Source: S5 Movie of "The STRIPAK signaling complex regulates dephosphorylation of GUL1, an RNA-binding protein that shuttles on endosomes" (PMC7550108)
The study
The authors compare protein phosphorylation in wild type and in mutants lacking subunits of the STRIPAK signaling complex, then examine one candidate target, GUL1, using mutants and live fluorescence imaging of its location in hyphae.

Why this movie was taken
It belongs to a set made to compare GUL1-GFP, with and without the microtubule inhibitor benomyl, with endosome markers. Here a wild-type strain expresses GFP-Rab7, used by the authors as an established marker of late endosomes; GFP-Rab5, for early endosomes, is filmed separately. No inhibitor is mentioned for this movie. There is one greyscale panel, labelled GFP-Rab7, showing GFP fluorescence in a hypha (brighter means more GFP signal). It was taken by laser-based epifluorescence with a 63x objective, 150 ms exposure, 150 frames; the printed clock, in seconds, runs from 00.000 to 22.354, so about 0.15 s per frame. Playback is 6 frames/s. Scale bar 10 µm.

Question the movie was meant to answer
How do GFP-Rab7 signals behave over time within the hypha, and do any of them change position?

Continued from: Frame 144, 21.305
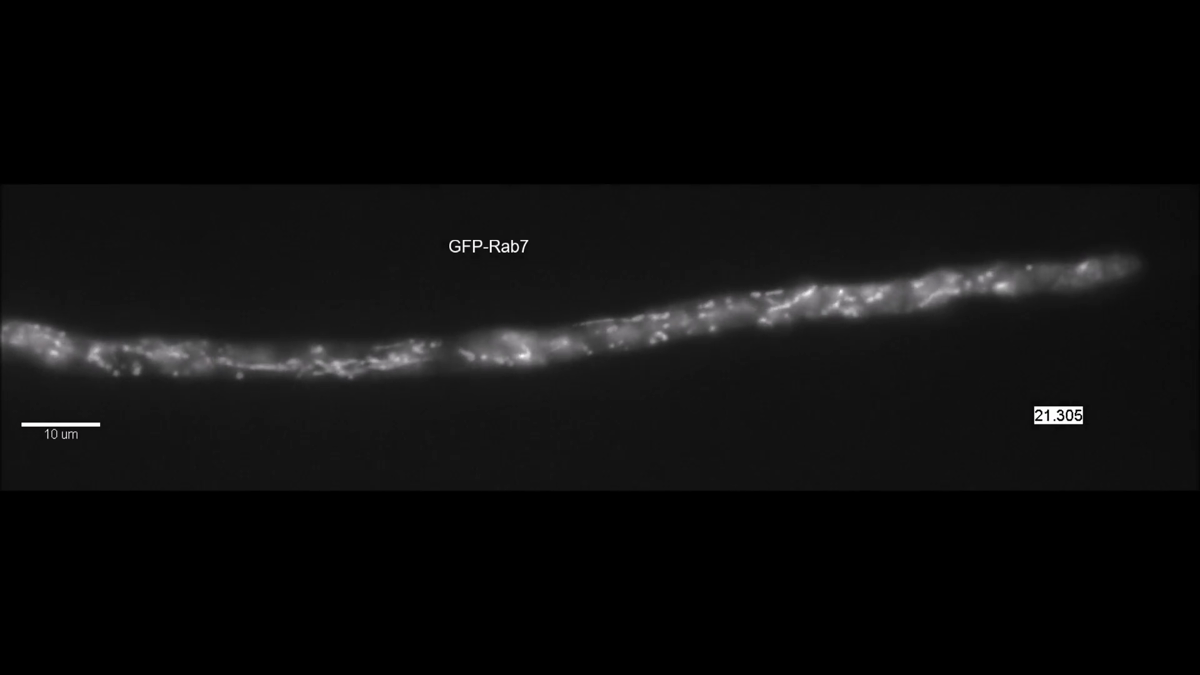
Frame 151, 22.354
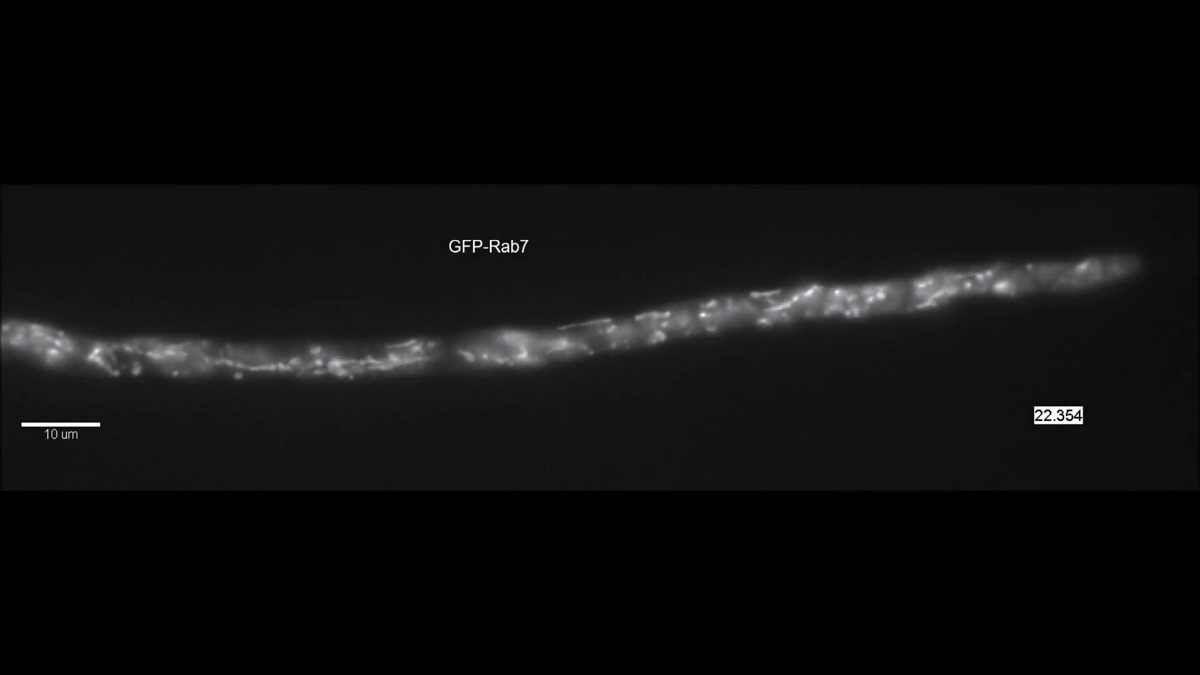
A long Rab7 tubule at the upper cortex keeps extending toward the base and separates at its rear. Its free end advances about 2 µm in this last second, at roughly 2 µm/s, leaving a straight strand about 7 µm long that now has a gap of 2-3 µm between it and the cluster it extended from. Pulling by a minus- or plus-end motor along a cortical microtubule would give this straight shape and steady pace; a break by fission and a link out of focus both explain the gap.

In the subapical zone membranes reshape in place. The two-lobed body loses its faint outer arm, and its apical lobe becomes the rounder and brighter of the two by 22.35 s, so Rab7-rich membrane has probably gathered into a swelling, or that lobe has come into focus. The short rod at the upper cortex on the basal side of the long curved tubule reaches back toward a neighbouring punctum from about 22.05 s, perhaps extending or docking. The compact punctum and long curved tubule barely move, arguing against drift. Over these 22 s most Rab7 compartments flexed around anchors, but several bodies and tubule ends moved directionally over 2-8 µm, toward both apex and base.

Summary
This hypha carries GFP-Rab7 on late endosomes and probably vacuolar tubules, as puncta, rods and branched clusters along the cell, sparse over roughly the last 15 µm before the apex. Most of these membranes stayed near anchors while thin parts flexed, extended or drew in: a strand reached 1-1.5 µm further by 5.55 s, arms shortened by 8.5 s, and a cortical patch narrowed again by 20.25 s. Against this background several compartments moved directionally at about 1-2 µm/s. A cortical tubule sent its end several micrometres toward the apex between about 9 and 13 s; two bodies travelled together 5-6 µm toward the apex from 13.5 to 17.1 s; a rod and a mass of Rab7 membrane each crossed 2-3 µm to another site around 13-15 s. From 17.1 s another tubule reached basally, ending as a 7 µm strand. Such speeds suggest microtubule motors, but cytoplasmic movement, membrane tension and focus changes contribute to some of it.

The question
GFP-Rab7 signals do change position. Most shift 1-2 µm by bending, extending and regrouping; a minority make directed runs of about 2-6 µm, and tubule ends reach farther. The paired bodies at the upper cortex between 13.5 and 17.1 s are the clearest case: they move frame by frame while the opposite cortex does not. Movement occurred in both directions. These runs are slower, shorter and rarer than those in the companion GFP-Rab5 movie, where single signals ran 12 to nearly 40 µm at about 3-5 µm/s. That contrast agrees with Ustilago maydis, where Rab7 is mainly on static compartments but occasionally shuttles (PMC5415202). Crowding could still hide faint fast carriers, and without inhibitor the role of microtubules cannot be judged.

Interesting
1. Two Rab7 bodies kept a nearly fixed spacing through a run of 5-6 µm, and the leading one went on after the rear stopped. They may be two endosomes on one microtubule, or swellings on one tubule that then stretched. I am very sure of the run, unsure of the link. Test: film with a microtubule marker and benomyl, and bleach one body to see whether it recovers from the other.

2. A thin Rab7 tubule reached roughly 10 µm toward the base between 17.1 and 22.35 s, and its outer 7 µm then appeared separate. Motors may pull vacuolar tubules out and help to break them. I am confident of the extension at its start and end; in between, a faint part may have come into focus. In the related Neurospora crassa, Rab7 marks prevacuolar compartments that change shape rapidly, next to a tubular vacuole network (PMC10124863). Test: a vacuolar dye in a second channel and fast optical sections.

3. The lone round Rab7 body at the cortex crept about 1 µm toward the apex over the first 13-15 s, dimming and flattening, then stayed put. Other membranes moved differently, so this was not drift of the whole hypha. It may be loosely tethered, or carried by slow cytoplasmic flow toward the tip. The apex itself moved by less than about 0.5 µm, too little to measure growth. Test: film for minutes with an apical growth marker and a cortical reference.

